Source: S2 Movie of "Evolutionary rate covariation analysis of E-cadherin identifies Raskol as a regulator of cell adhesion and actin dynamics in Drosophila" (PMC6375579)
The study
The authors use a comparison of protein evolutionary rates to pick genes possibly linked to the adhesion protein DE-cadherin, then knock them down by RNAi in border cells, a group of 6-8 follicle cells around two polar cells that leaves the anterior of the fly egg chamber and travels together towards the oocyte. One candidate is raskol (CG42684), predicted to encode a GTPase activating protein.

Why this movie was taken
It shows the raskol RNAi condition, to be compared with a control RNAi movie. The egg chamber was dissected and filmed live in culture medium. slbo-GAL4 drives both the raskol RNAi and lifeact-GFP, which labels F-actin, in the border cells. Single panel, one channel in grey, confocal. 20 µm z-stacks (1 µm steps) were taken every 2 min; 16 frames, so about 30 min. Whether frames are projections is not stated. No clock, scale bar or migration direction is marked.

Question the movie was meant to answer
With raskol knocked down, where around the cluster do actin-labelled protrusions form, and how do they and the cluster change over time?

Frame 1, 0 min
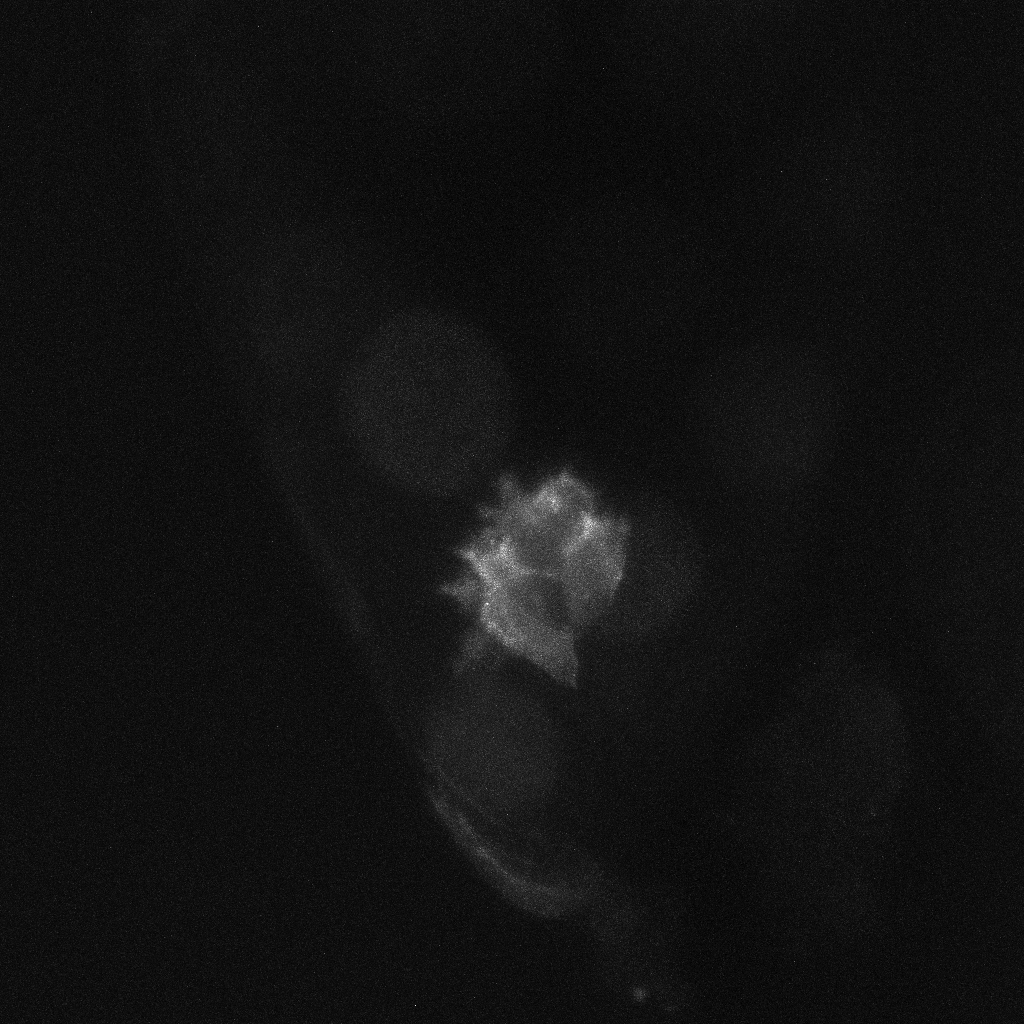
Border cells migrate as a group, carrying two non-motile polar cells between the giant nurse cells towards the oocyte. In normal clusters, oocyte-derived ligands act through the receptors PVR and EGFR to favour Rac-driven actin assembly at the front. DE-cadherin grips the nurse cells for traction, holds the cluster together and helps suppress protrusions elsewhere. Raskol, a predicted GTPase activating protein, would switch off a small GTPase, so its knockdown asks whether that brake helps confine protrusions to the front.

Here the cluster has already left the epithelium and lies among nurse cells, whose large nuclei show as faint discs. The lifeact-labelled curved epithelium with a stalk-like strand beyond it is probably the anterior tip, which would put the oocyte on the opposite side of the cluster. The border cells remain joined, with F-actin concentrated in patches at the cortex and near cell contacts; the dimmer central areas are probably polar cells, which lack the driver, or nuclei.

Protrusions are not limited to one leader: short actin-rich spikes crowd the flank facing the nearby follicle epithelium and the presumed front, while broader, tapered extensions point back towards the tip. One frame cannot show whether these are growing, retracting or trailing tails.

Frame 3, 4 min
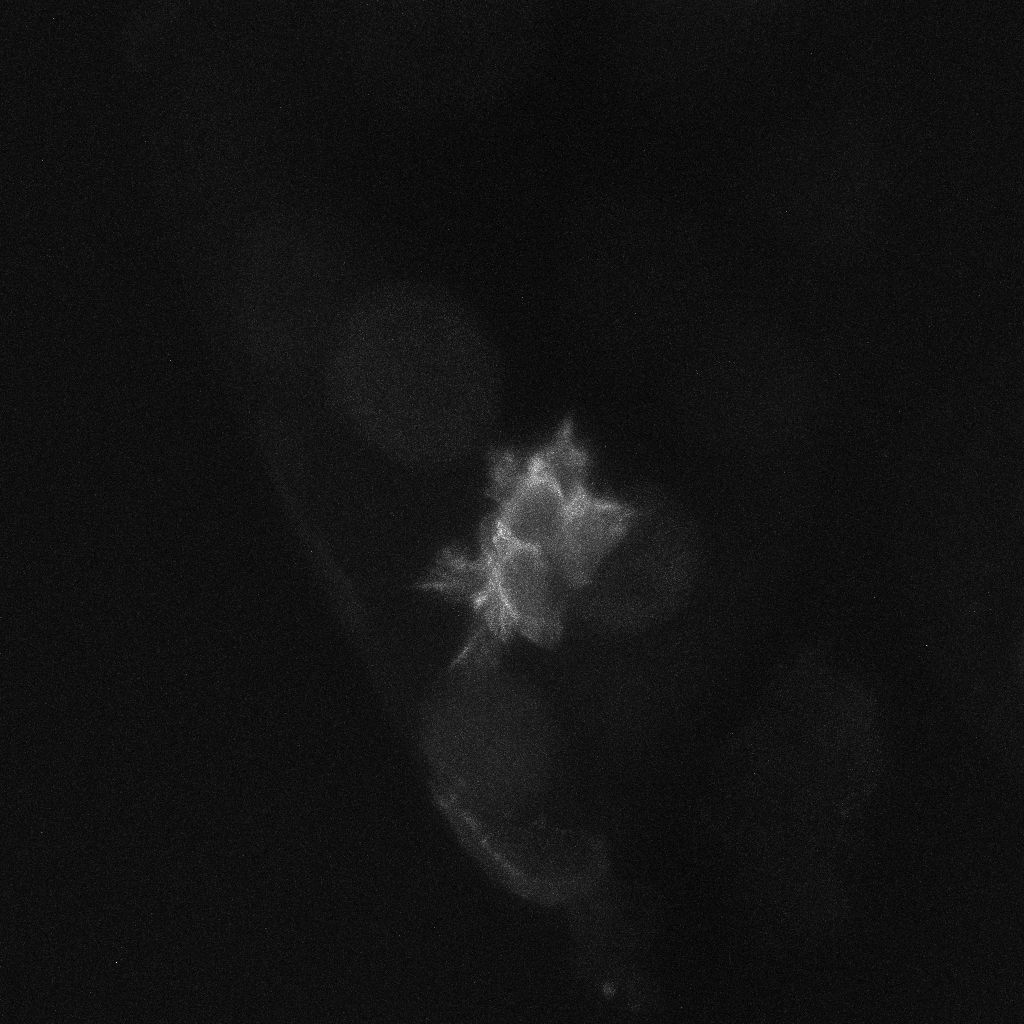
Border cells are extending actin-rich protrusions in several directions at once, so no single leader dominates. On the flank facing the follicle epithelium, one protrusion lengthens by 2 min with F-actin concentrated at its tip, then stops gaining length and splays into a branched process by 4 min. Over the second half of the interval, a presumed front cell pushes out a spike, and a cell on the opposite flank draws into a point beside a nurse cell nucleus.

The two rear extensions behave differently. The broad one shortens and rounds, mainly after 2 min, so it was probably a tail being pulled in. The other keeps its tip nearly in place while sharpening into a thin actin spike, perhaps because it is still attached to the nurse cells.

This would fit poorly confined GTPase activity that ends in Rac-driven actin assembly, but it does not single out Rac: constitutively active Rap1 also gives border cells ectopic protrusions (PMC12060239), and activity is not measured here. The cluster stays joined and shifts away from the presumed anterior tip, but most nearby nurse nuclei shift by about the same amount, so true migration is uncertain.

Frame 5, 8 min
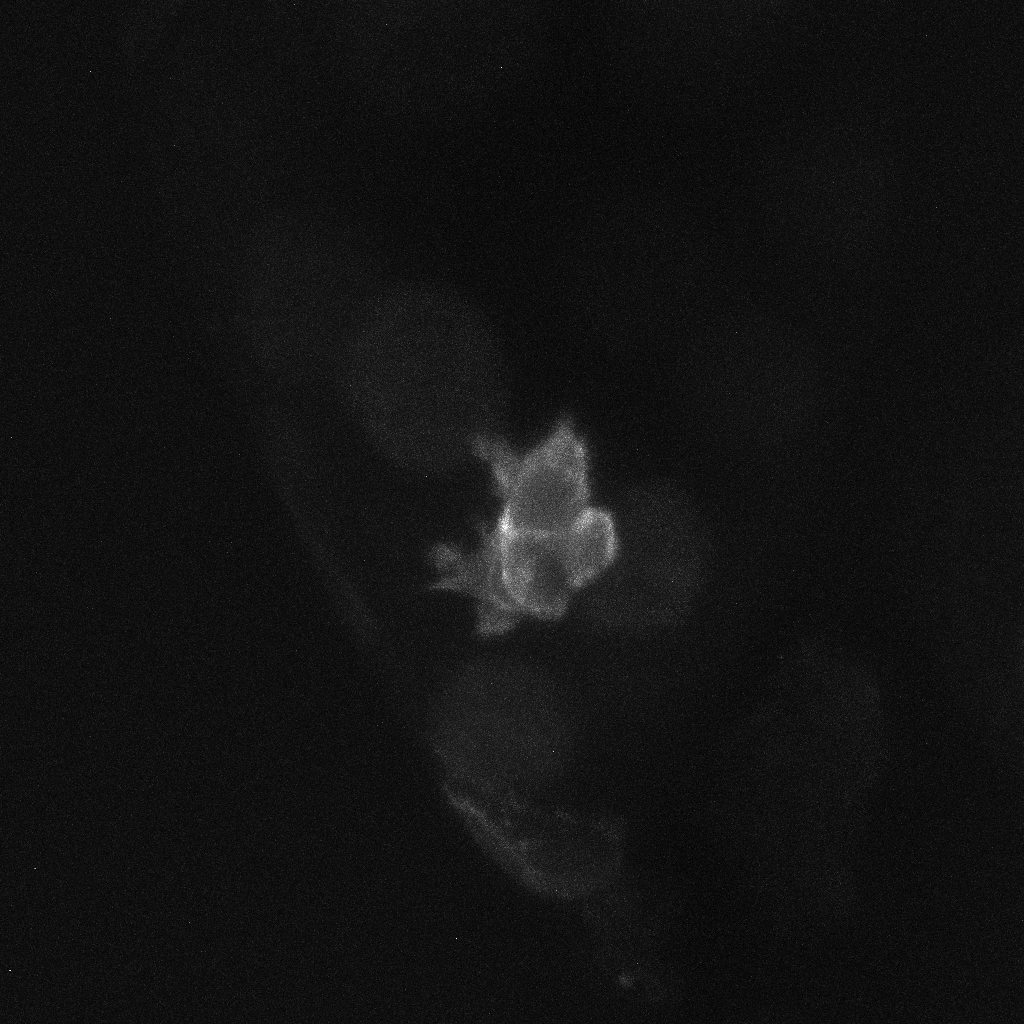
The border cells keep exchanging protrusions around the cluster instead of settling on one leader. The cell beside the nurse nucleus, on the flank away from the follicle epithelium, loses its point by 6 min and rounds up with F-actin along its outer cortex. This suggests protrusive assembly has given way to a contractile cortex, probably through myosin, though a change in focal plane could contribute.

The thin rear spike becomes a blunt stub by 8 min, so any attachment to the nurse cells has probably let go. Meanwhile, a second front arm lengthens by 6 min and persists beside the original one, whose base broadens. The epithelium-facing protrusion also persists, forked at 8 min. Its long-lived, off-axis branches fit weakened confinement of Rac-type signalling, but do not identify the GTPase.

The rear draws in while the front tip barely advances, making the cluster more compact. The surrounding tissue drifts too, so this is not yet clear migration.

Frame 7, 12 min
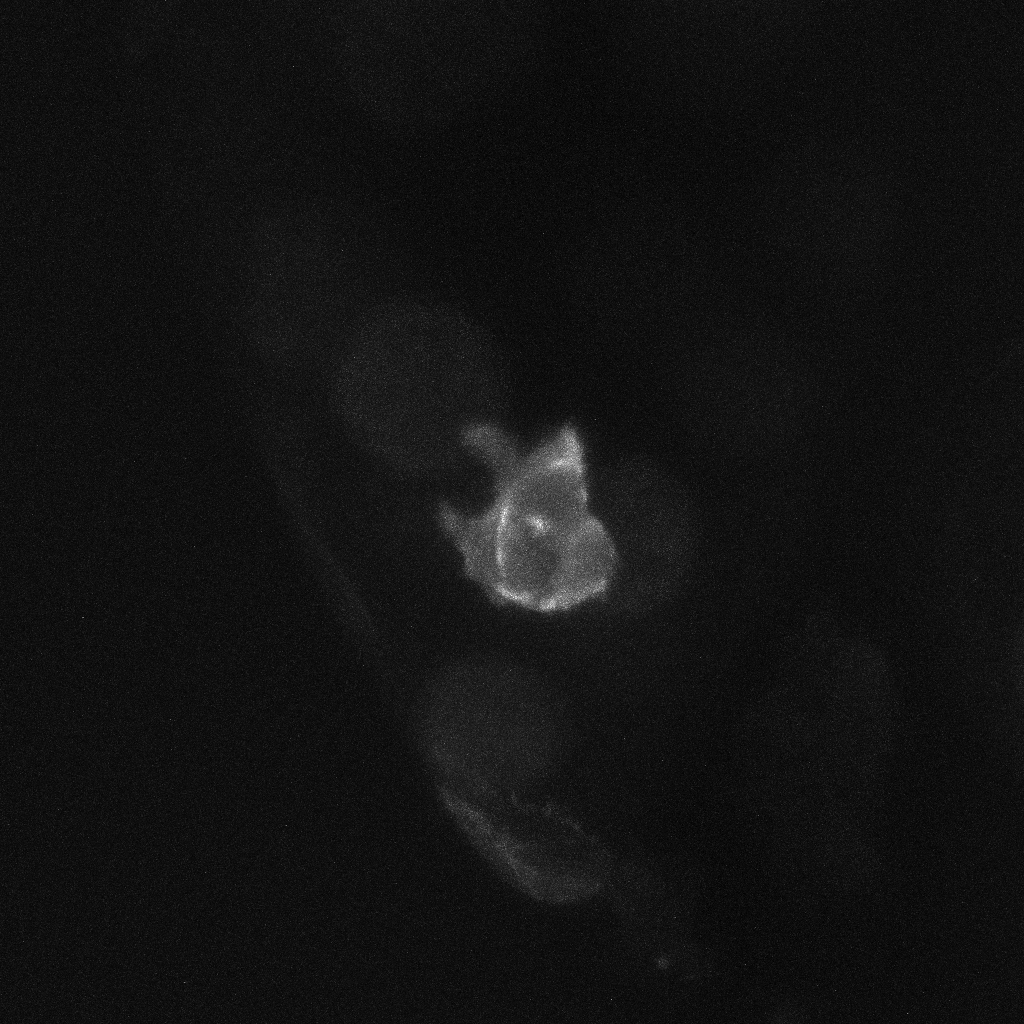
The border cells have now pulled in their rear and rearranged their outward protrusions, but three still compete. By 10 min the blunt rear stub has nearly gone. By 12 min a smooth F-actin-rich arc spans the back, including the cell beside the nurse nucleus, which probably reflects myosin-driven cortical contraction that suppresses protrusion there.

The lead spike is unstable. It collapses into a broad actin-rich cap with a tiny side spike at 10 min, then a point rebuilds by 12 min. The second front arm survives, thickening and curving toward the epithelium-side nurse nucleus. The forked flank protrusion shrinks to short spikes, then a single tapered horn angles forward. Actin assembly thus restarts repeatedly at the front and flank, so the cluster retains some front-rear bias while failing to choose one leader, consistent with poor GTPase confinement.

The F-actin line between the two dim central areas gives way to a bright spot, perhaps a contact being remodelled or a change of focus. The front still makes no clear advance.

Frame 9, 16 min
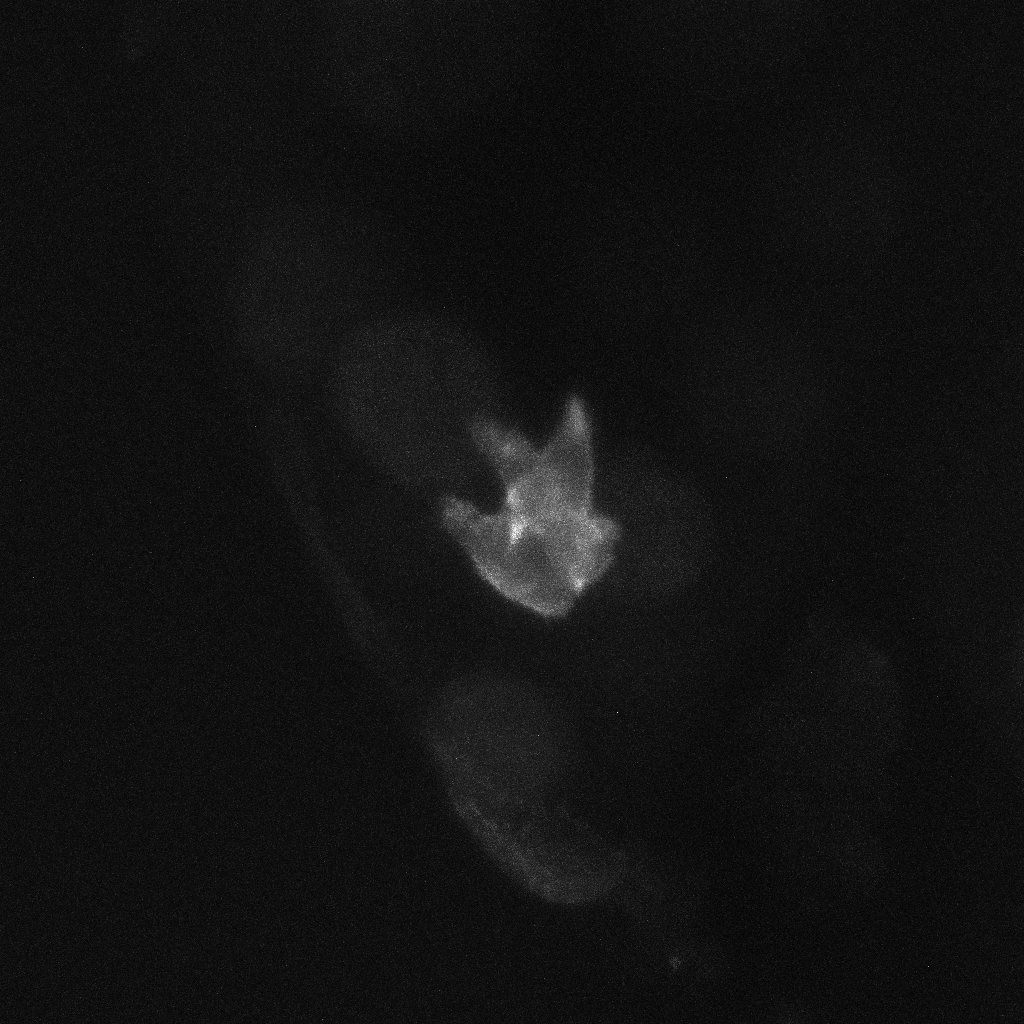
The border cells are pushing harder at the front but still not committing to one leader. The rebuilt lead protrusion narrows and lengthens, its tip gaining about 15% of a cluster diameter and drawing level with the middle of the epithelium-side nurse nucleus. The body follows only slightly and the rear holds, so the cluster mostly stretches. Actin assembly has perhaps outpaced the traction or rear release needed to bring the group forward.

Its rivals persist. The second front arm straightens beside the epithelium-side nurse nucleus, and the flank horn gathers F-actin at its tip by 14 min, then becomes a blunt finger. On the opposite flank, a small point at 14 min is followed by a short knob higher up at 16 min, so the protrusion block I inferred there was brief at most.

The rear F-actin arc weakens by 16 min, leaving bright foci near cell contacts. Tension may be shifting to junctions, although the anterior epithelium also blurs, suggesting some focus change. Persistent side protrusions again fit poor GTPase confinement.

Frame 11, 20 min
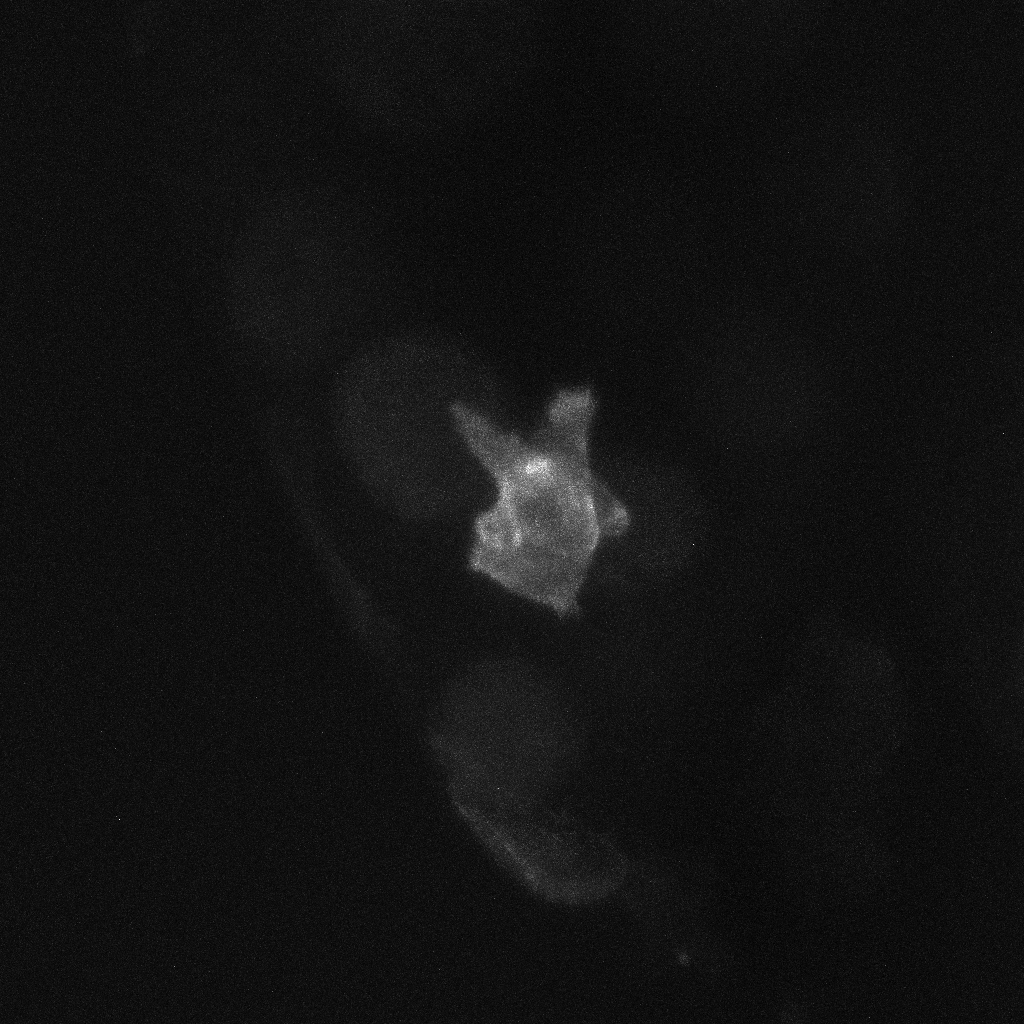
The border cells are shifting protrusive strength between rivals, and the lead cell is losing its edge. Its tip barely advances and broadens into an F-actin-rich pad by 18 min, then a blunt, slightly hooked end. Meanwhile, the second front arm sharpens and, mainly after 18 min, lengthens along the epithelium-side nurse nucleus. The two arms now diverge, so they probably pull the front in different directions.

The flanks also trade places: the epithelium-facing finger thins to a spike, then is absorbed into a rounded, actin-rich edge, whereas the opposite knob sharpens, then swells around an F-actin-rich tip. The smooth rear draws into a small point by 18 min that persists, so contraction does not keep the back free of protrusions for long.

Inside, a diagonal contact line at 18 min gives way to a bright focus between the front arms, either junction remodelling or a focus change. The cluster body now moves up behind its front arms by about a tenth of its diameter while the anterior tip and rear point hold still, so the competing arms do not prevent forward movement. The epithelium-side nurse nucleus slides back beside it, so progress judged against that nucleus alone would look too large.

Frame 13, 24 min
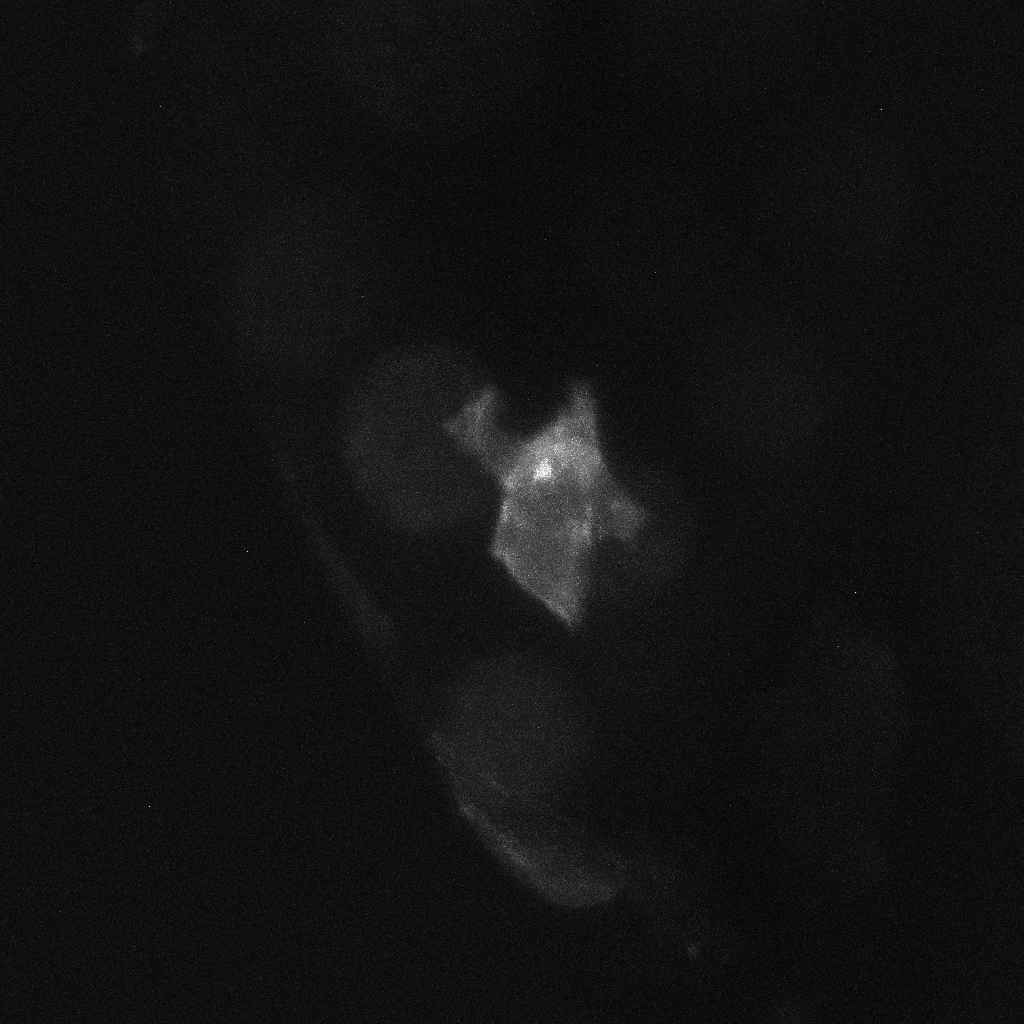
The border cells still hold three rival protrusions at the front and flank, remodelling their tips rather than choosing one leader. The second front arm first swells at its end by 22 min, then flares into a two-pointed fork beside the epithelium-side nurse nucleus, as if actin assembly there has split. The lead cell rebuilds a narrow spike by 22 min, but this shortens onto a broad base by 24 min, gaining no ground. On the opposite flank, the knob lengthens and splays, then blunts and dims.

The epithelium-facing lobe is drawn in, leaving only a corner, and the rear tapers backward into a longer point. The body therefore becomes narrower and longer, probably through cortical contraction at the sides while the tail remains held.

F-actin at the base of the front arms spreads into a crescent, then condenses to a focus; the crescent edges a dim central area, so it probably marks contact between front and central cells. The cluster stays joined and its body edges forward only slightly. The surviving side and rear protrusions, rather than the slow progress, are what fit poor GTPase confinement.

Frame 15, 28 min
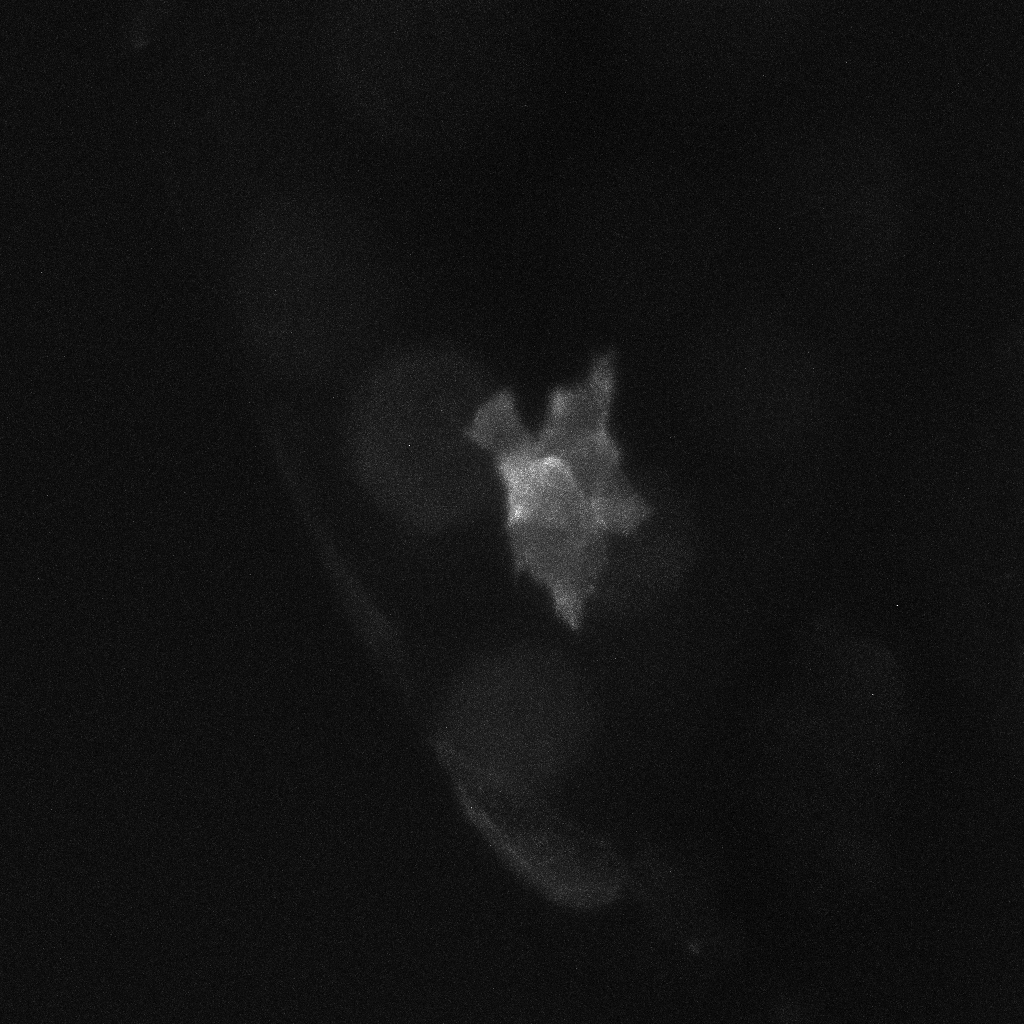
The lead border cell is pushing forward again, and although its actin front splits, the cluster body begins to follow. F-actin first gathers at its tip by 26 min. By 28 min the protrusion has widened and lengthened well past its earlier position, with a shorter branch on the side facing the second front arm. The body shifts forward by about 7-10% of a cluster diameter while the anterior tip stays still, less than half the gain of the lead tip or a little more.

The second arm concentrates F-actin at its end at 26 min, then dims, broadens and draws back slightly, so its lead was temporary. The opposite-flank knob rebuilds a small actin-rich, branched tip, then fills out into a broad wedge.

The rear tip stays put while the body behind it narrows into a tail and the epithelium-facing corner shrinks to a small spike. The cluster therefore stretches between an advancing front and body and a probably still-anchored rear.

The inner focus lengthens, then becomes an F-actin arc capping a rounded central region, which supports contact remodelling there. Protrusions this persistent and multidirectional fit weak GTPase confinement, though only a control comparison can attribute it to Raskol loss.

